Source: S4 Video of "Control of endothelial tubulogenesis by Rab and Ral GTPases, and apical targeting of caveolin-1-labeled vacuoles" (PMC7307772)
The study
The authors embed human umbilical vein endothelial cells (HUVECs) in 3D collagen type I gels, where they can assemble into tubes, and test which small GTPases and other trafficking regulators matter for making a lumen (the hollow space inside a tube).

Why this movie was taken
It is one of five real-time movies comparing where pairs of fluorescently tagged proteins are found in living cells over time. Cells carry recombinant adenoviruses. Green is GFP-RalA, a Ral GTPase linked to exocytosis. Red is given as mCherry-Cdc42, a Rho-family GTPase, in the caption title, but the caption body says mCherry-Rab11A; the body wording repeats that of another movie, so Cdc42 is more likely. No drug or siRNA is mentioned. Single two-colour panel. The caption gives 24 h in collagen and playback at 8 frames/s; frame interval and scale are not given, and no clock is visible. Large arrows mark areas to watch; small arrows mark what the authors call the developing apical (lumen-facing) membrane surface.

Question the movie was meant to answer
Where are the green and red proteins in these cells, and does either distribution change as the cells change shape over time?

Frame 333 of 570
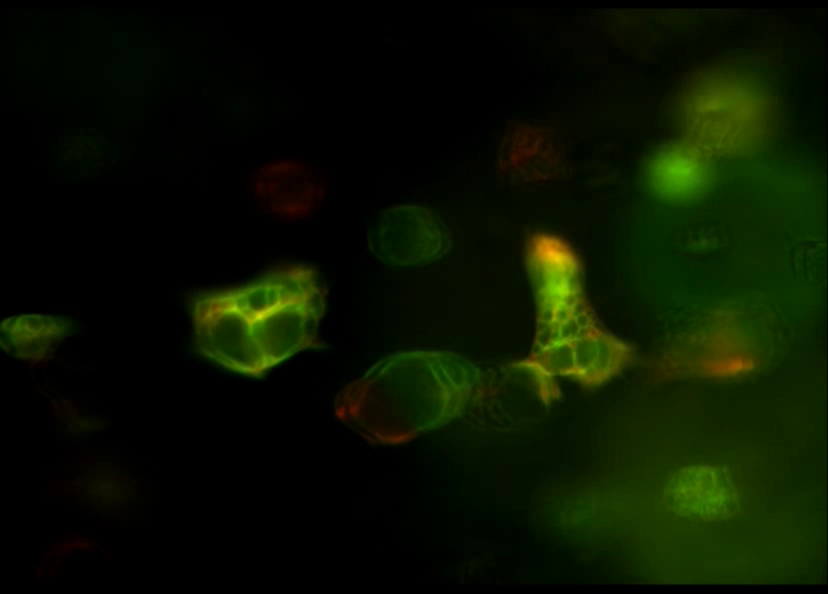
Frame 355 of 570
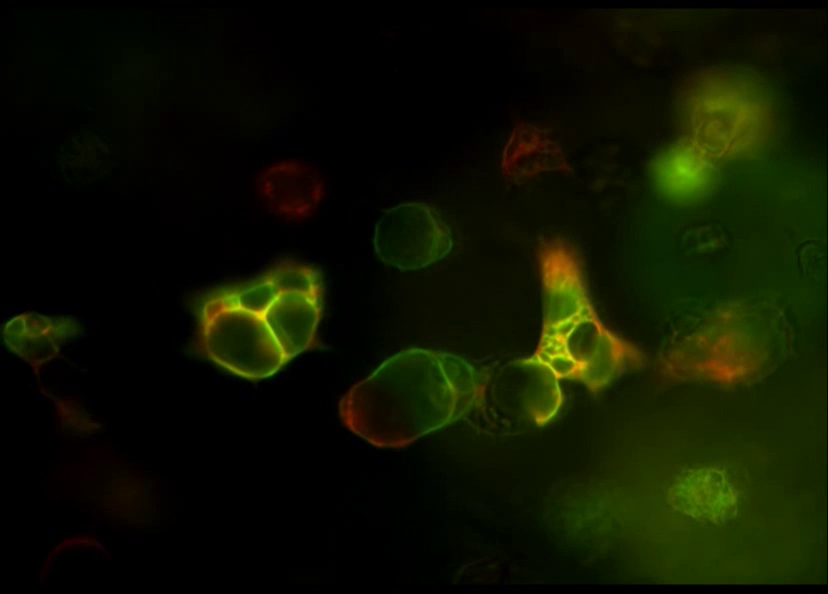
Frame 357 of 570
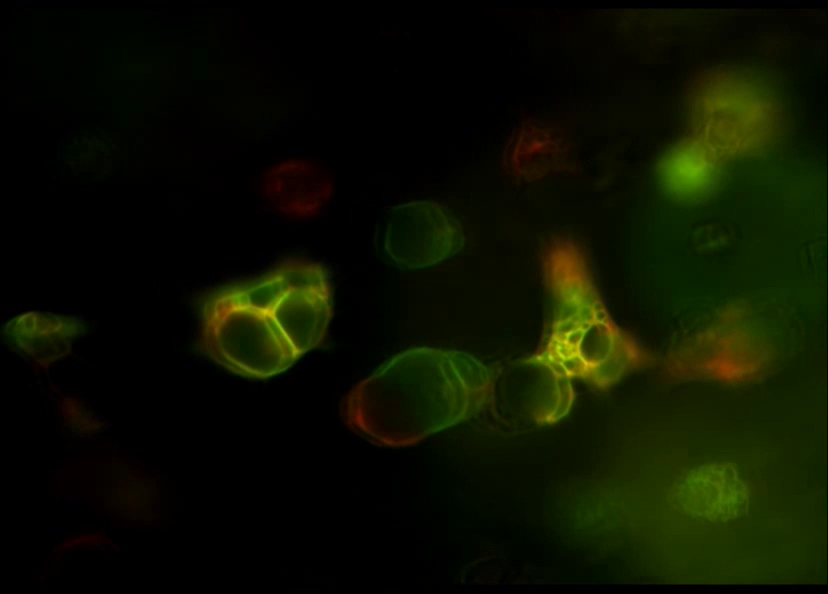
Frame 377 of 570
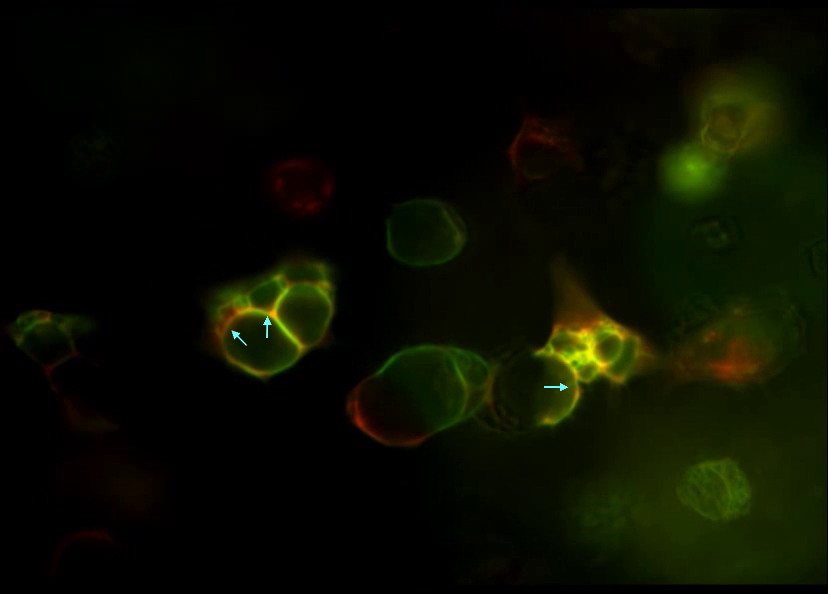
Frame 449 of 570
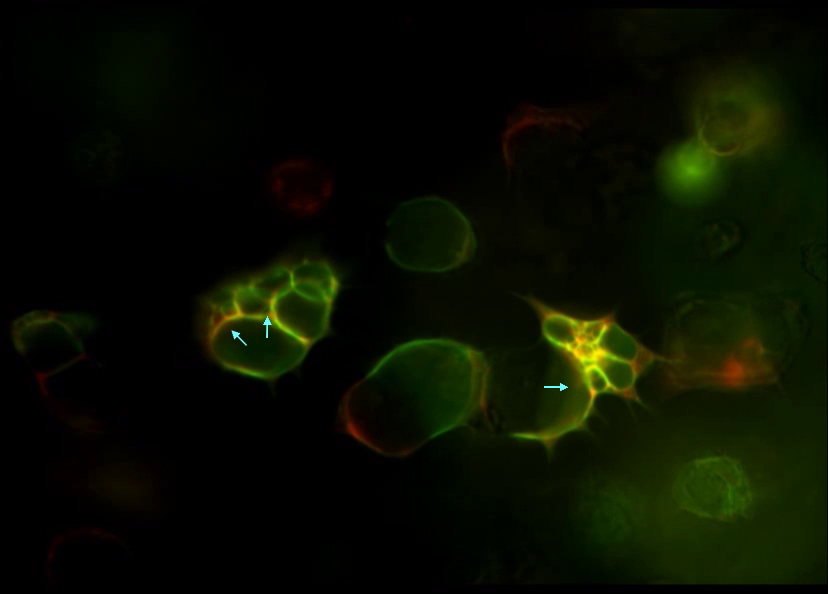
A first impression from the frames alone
The boundary opens, but the two markers stay at opposite ends for the rest of the movie. Frames: the mCherry-rich wall is lost over about ten frames and does not return. One space remains, with mCherry at one pole and RalA over the rest, including a dim RalA haze that grades toward the dark mCherry end. Inference: full cell-cell fusion would probably let the tagged proteins mix over so long a period, so lasting segregation favours two cells lining a shared lumen. That would make local opening of the wall between two hollow cells a direct route to a multicellular lumen. The haze may be a thin RalA cell sheet lying above or below the space.

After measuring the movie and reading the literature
Two hollow cells join spaces without mixing markers
In one pair of neighbouring blood-vessel cells, one mostly red and one mostly green, a wall between two hollow spaces disappears and the colours stay at opposite ends of the single space left behind; the wall lost may belong to the red cell alone rather than being the boundary between the cells.

The decisive tests could not be run: the movie is a single widefield plane with no z-stack, junction or nuclear marker, or dye in the cavity. What follows rests on one pair and one wall-loss event.

Two neighbouring endothelial cells, one mostly mCherry and one mostly GFP-RalA, hollow out and end up bordering one space. The first reader's description holds. The red-rich wall fades from about frame 300, breaks with a visible stub at 326-328 and is gone by 331. The field jumps twice and two frames are blended ghosts, so I registered the movie on two other cells. Wall prominence still falls to about zero, unevenly, while a septum inside the green cell stays sharp. Afterwards the red pole keeps a red fraction of 0.61-0.71 and the green wall 0.27-0.33. The red pole does drift down late, mostly with loss of red signal; the red arc's apparent shrinkage is unreliable.

The interpretation needs narrowing. At frames 100-142 the red cell's cavity has its own RalA-positive rim, and the green cell's front wall is a separate line 13-15 px away. That line is absent by 148. From then on the green-hazed space is edged by red for 9-17 px beyond the remaining wall. The wall lost later therefore descends from the red cavity's own rim. My best reading, an inference, is that the green cavity reached the red cell's surface first, and about 180 frames later the red cell's giant vacuole opened into a space already touching both cells.

Three things count against this. Just before loss, the wall's green ridge sits slightly to the green side of its red ridge, so a thin layer of the green cell may be present. The green ridge at 142-150 may have swept back rather than broken. Part of the red strip may be blur. Lasting segregation disfavours full cell fusion but cannot exclude it, because the frame interval is unknown.

By eye, walls also vanish in 3 of 4 other movies; colours clearly stay apart in 1 of 4. The order of opening was not tested there.

The paper describes vacuole fusion within cells. Fig 10A, the same protein pair in fixed cells, does not show this event; Figs 9 and 11 show lumens with unequal colour. Emptying of vacuoles into a lumen between cells is an established idea. This is a clear live example of a known kind; only the order and delay may be new.

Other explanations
1. Opening of a true cell-cell wall, as the first reader proposed (about 25%). For: the offset green ridge just before loss. Against: the green front ridge was gone about 180 frames earlier and the wall descends from the red cavity rim.
2. Full cell-cell fusion (about 7%). For: slight fall of the red-pole fraction late on. Against: poles stay at 0.61-0.71 versus 0.27-0.33. Frame interval is unknown and anchoring could slow mixing, so this is not excluded.
3. Wall tilted or out of focus but intact (about 10%). For: widefield, and the wall fades from about frame 300. Against: the septum stays sharp, stubs appear, no wall returns through the frames viewed.
4. Artefact of jumps, ghost frames or display (about 3%). Jumps and ghosts are real and overlap the event, but loss persists in clean registered frames 329-332 and after.

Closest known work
Nearest: PMC7307772 (source; opened, passages). Same: vacuole fusion makes the lumen in this assay. Different: described within cells, no joining of two marked cells described in the passages read. PMC3899873 (opened, passages): model and background stating that vacuoles may be exocytosed to make a lumen between cells, alongside cell-cell repulsion. Same in concept; it is simulation, not a live two-colour pair. PMC5598984 (opened, passages): Src-labelled vacuole fusion and multicellular lumens in the same assay. PMC4728208 (opened, passages): live videos of ECs assembling multicellular tubes with vacuolation; no marked pair in the passages read. PMC4610218: search abstract only, cell hollowing versus cord hollowing. Older primary papers on vacuole joining were not opened. Left as new: only the order and delay of two openings in one live pair.

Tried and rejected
Unregistered wall tracking was replaced for the opening because field jumps moved the wall toward the search limit; its frames 190-322 are still used for wall-to-colour-switch distance. Automatic red-arc length was dropped because the outline failed in several frames. At frame 200 the trace followed other walls, so its values (0.86 and 0.44) are not used. A second wall loss in S1 at 375-390 was suspected, but is not clear enough in a check and is not counted. Mixing time was not computed, as interval and scale are unknown. Eight literature searches returned no tracked two-colour joining of two endothelial cavities; that is a limited search.

